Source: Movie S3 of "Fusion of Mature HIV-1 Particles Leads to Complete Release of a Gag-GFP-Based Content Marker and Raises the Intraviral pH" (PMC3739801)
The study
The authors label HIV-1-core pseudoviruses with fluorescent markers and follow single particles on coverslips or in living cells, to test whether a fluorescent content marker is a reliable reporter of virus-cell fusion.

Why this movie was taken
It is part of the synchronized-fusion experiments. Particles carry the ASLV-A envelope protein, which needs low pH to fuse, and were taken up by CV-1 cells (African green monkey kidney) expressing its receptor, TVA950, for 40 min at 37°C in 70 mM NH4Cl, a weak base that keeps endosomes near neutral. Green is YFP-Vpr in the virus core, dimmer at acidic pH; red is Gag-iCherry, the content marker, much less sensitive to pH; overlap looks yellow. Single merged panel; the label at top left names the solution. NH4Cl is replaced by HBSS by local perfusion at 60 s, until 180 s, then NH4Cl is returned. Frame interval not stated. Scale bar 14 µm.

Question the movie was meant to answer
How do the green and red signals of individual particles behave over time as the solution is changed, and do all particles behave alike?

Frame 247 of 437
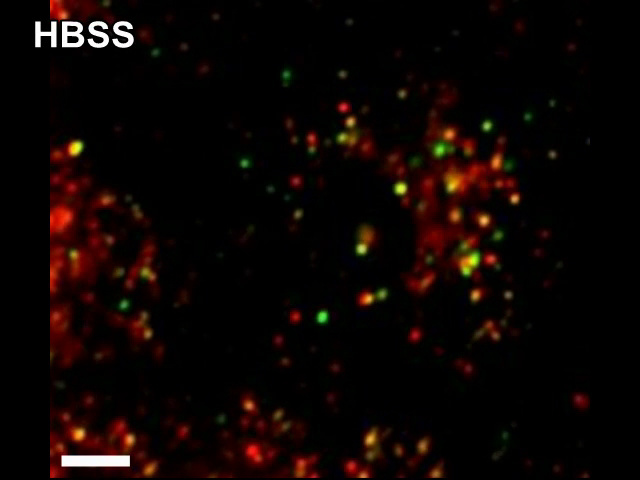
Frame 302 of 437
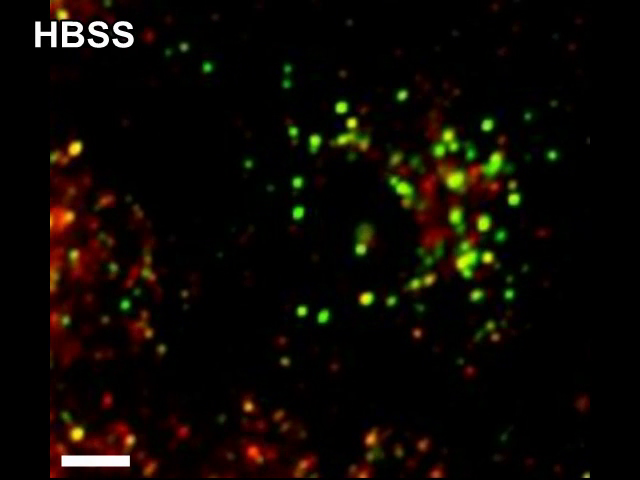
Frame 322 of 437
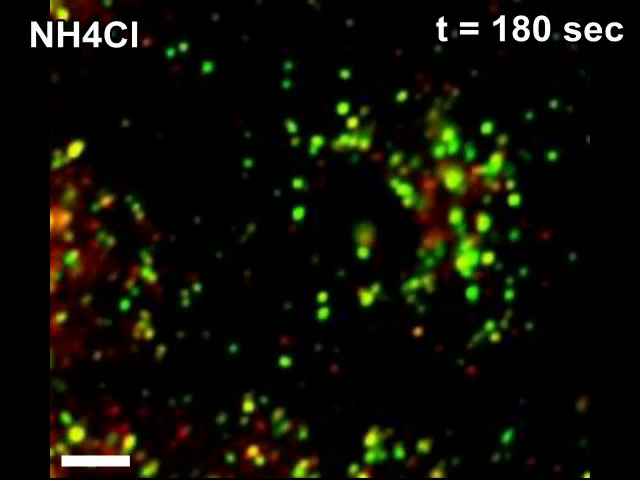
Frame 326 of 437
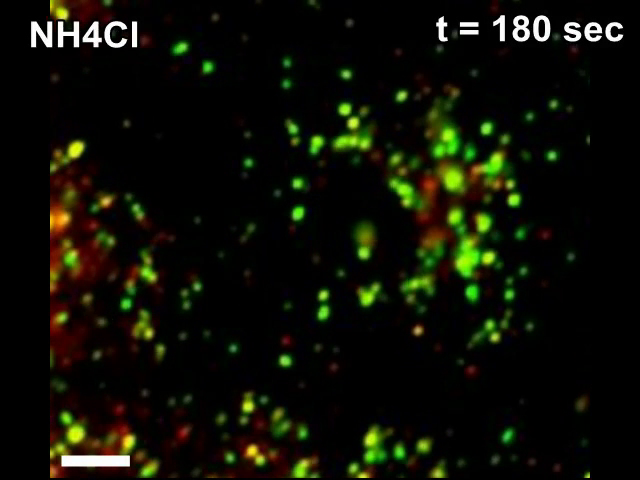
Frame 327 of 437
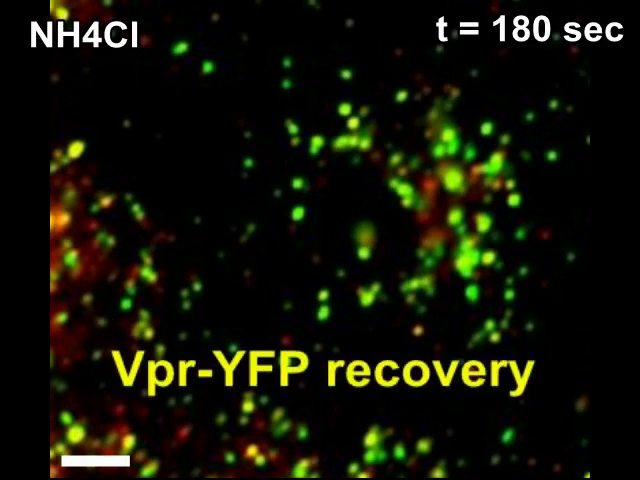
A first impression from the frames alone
Protons appear to equilibrate before content leaves: quenched, then two-marker, then YFP-dominated. Seen: the particle is iCherry-dominated at frame 262 and still mostly so at 274, shows both markers at 286, and is mainly YFP-Vpr by 299. Established: a narrow pore can pass protons while excluding a protein-sized marker. Inference: this is a lag between a small pore and its enlargement, seen in an uncrowded particle. It offers a per-particle readout of pore growth. Two virions sharing one spot could mimic it.

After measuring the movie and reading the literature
Virus turns neutral seconds before losing content
In one virus particle the pH-sensitive core marker brightens about four seconds before the red content marker is lost, which fits a small fusion pore that then widens; the authors already describe this for a neighbouring particle in the same movie.

What cannot be tested comes first. The movie has no separate raw channels, no second marker size and no way to count virions in a spot, so pore width and widening are inferred. What follows is one particle.

When the weak base is washed out, the virus interior acidifies and its YFP core marker dims. If a fusion pore then connects it to the cytosol, YFP brightens while the bath is still HBSS. The iCherry content marker needs a pore wide enough for a protein.

The reported order is in the pixels. Each acquired image lasts 3-4 file frames, about 2.14 s. At (297,181) YFP jumps from 58 to 201 between frames 279 and 283 and stays high; red persists at 283 and 286 and falls from 290. Correcting for green leaking into red with any coefficient from 0.25 to 0.55 leaves the order intact. The lag is about 4 s, within 2-6 s. Sequential acquisition explains one mixed image at most, not two. Up to about 15% of red may already be lost in the yellow images at c=0.47.

Most particles do not do this. Of 16 stable events with clear red loss, 13 changed within one image, two lagged by one and only this one by two; 19 more kept much of their red. Only this particle and (311,137) lag at every correction tested, and some sites are counted twice. The lower late particle nearby does not show the clean order.

Movie S4 is a partial repeat: red outlasts a first YFP step by about three images, but YFP only fully recovers when red is lost, and the paper calls the event concomitant. Figs 4B and 5B show simultaneous change. Movie S5 and Fig 8 show YFP recovery with no red loss.

The best reading is a proton-permeable pore that later widened (about 65%). Two virions in one spot remain the main rival; a single YFP step, near-complete red loss and point-like width speak against it but do not exclude it. Flicker is documented here, but then YFP recovery stalls too.

This is not new. The Fig 6B caption, from this very movie, reports delayed iCherry release in an arrowed particle, 'apparently due to slow dilation of a nascent fusion pore'. The arrow marks a larger neighbour. Later Lassa work plotted such lags systematically with YFP-Vpr and mCherry, and long-lived small ASLV pores were reported in 2011. What remains is one more unmarked, isolated example.

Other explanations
1) Two virions in one spot, one YFP-rich fusing first and one iCherry-rich second: about 18%. Against: one YFP step, near-complete red loss and spot width like other single spots (sigma about 2.5 px). But a diffraction-limited spot cannot exclude it and no step counting was possible. 2) Pore flicker before full opening: about 10%. The paper plots 10-20 s closures (Fig 7B); there YFP recovery stalls as well, whereas here YFP reaches its plateau at once. 3) Sequential channel acquisition, crosstalk or compression: about 4%. Sequential acquisition (stated for Movie S4) explains at most one mixed image and two are seen; the order survives c=0.25-0.55. 4) Slow release of capsid-held marker: about 3%; the authors argue against it.

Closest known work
Nearest: PMC3739801 (source, opened): same movie, same phenomenon, same explanation, on a neighbouring particle. PMC9410554 (opened at passages): Lassa pseudoviruses with YFP-Vpr and free mCherry; fusion classed as instant, delayed or no mCherry release, lags of seconds to minutes attributed to delayed pore enlargement to about 4 nm, lag distributions plotted in its Fig 5B; same readout, different envelope protein. PMC3024281 (opened at passages): ASLV EnvA/TVA950 pores a few nm wide that can stay small for minutes, inferred from NC-eGFP release rates; same envelope and receptor, no pH-to-content lag in the passages read. PMC3295812 (abstract only): influenza acidification versus pore formation. Left as new: only one more, unmarked example with a bounded lag.

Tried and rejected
Two scripts failed and were redone. Uncorrected red rises when YFP appears; treated as crosstalk. The lower late-switching particle (295,316) has two YFP steps (frames 265-268 and 276) and corrected red falls at about the second (lag 0): it does not repeat the clean order. One-image lags at (296,215), (487,256) and (73,254), and the 4-image lag at (447,149), appear only at some crosstalk settings and are not claimed. Several event pairs lie within 5 px of each other (for example (518,196)/(514,199)), so event counts exceed particle counts. Spots that moved into the window were filtered out.

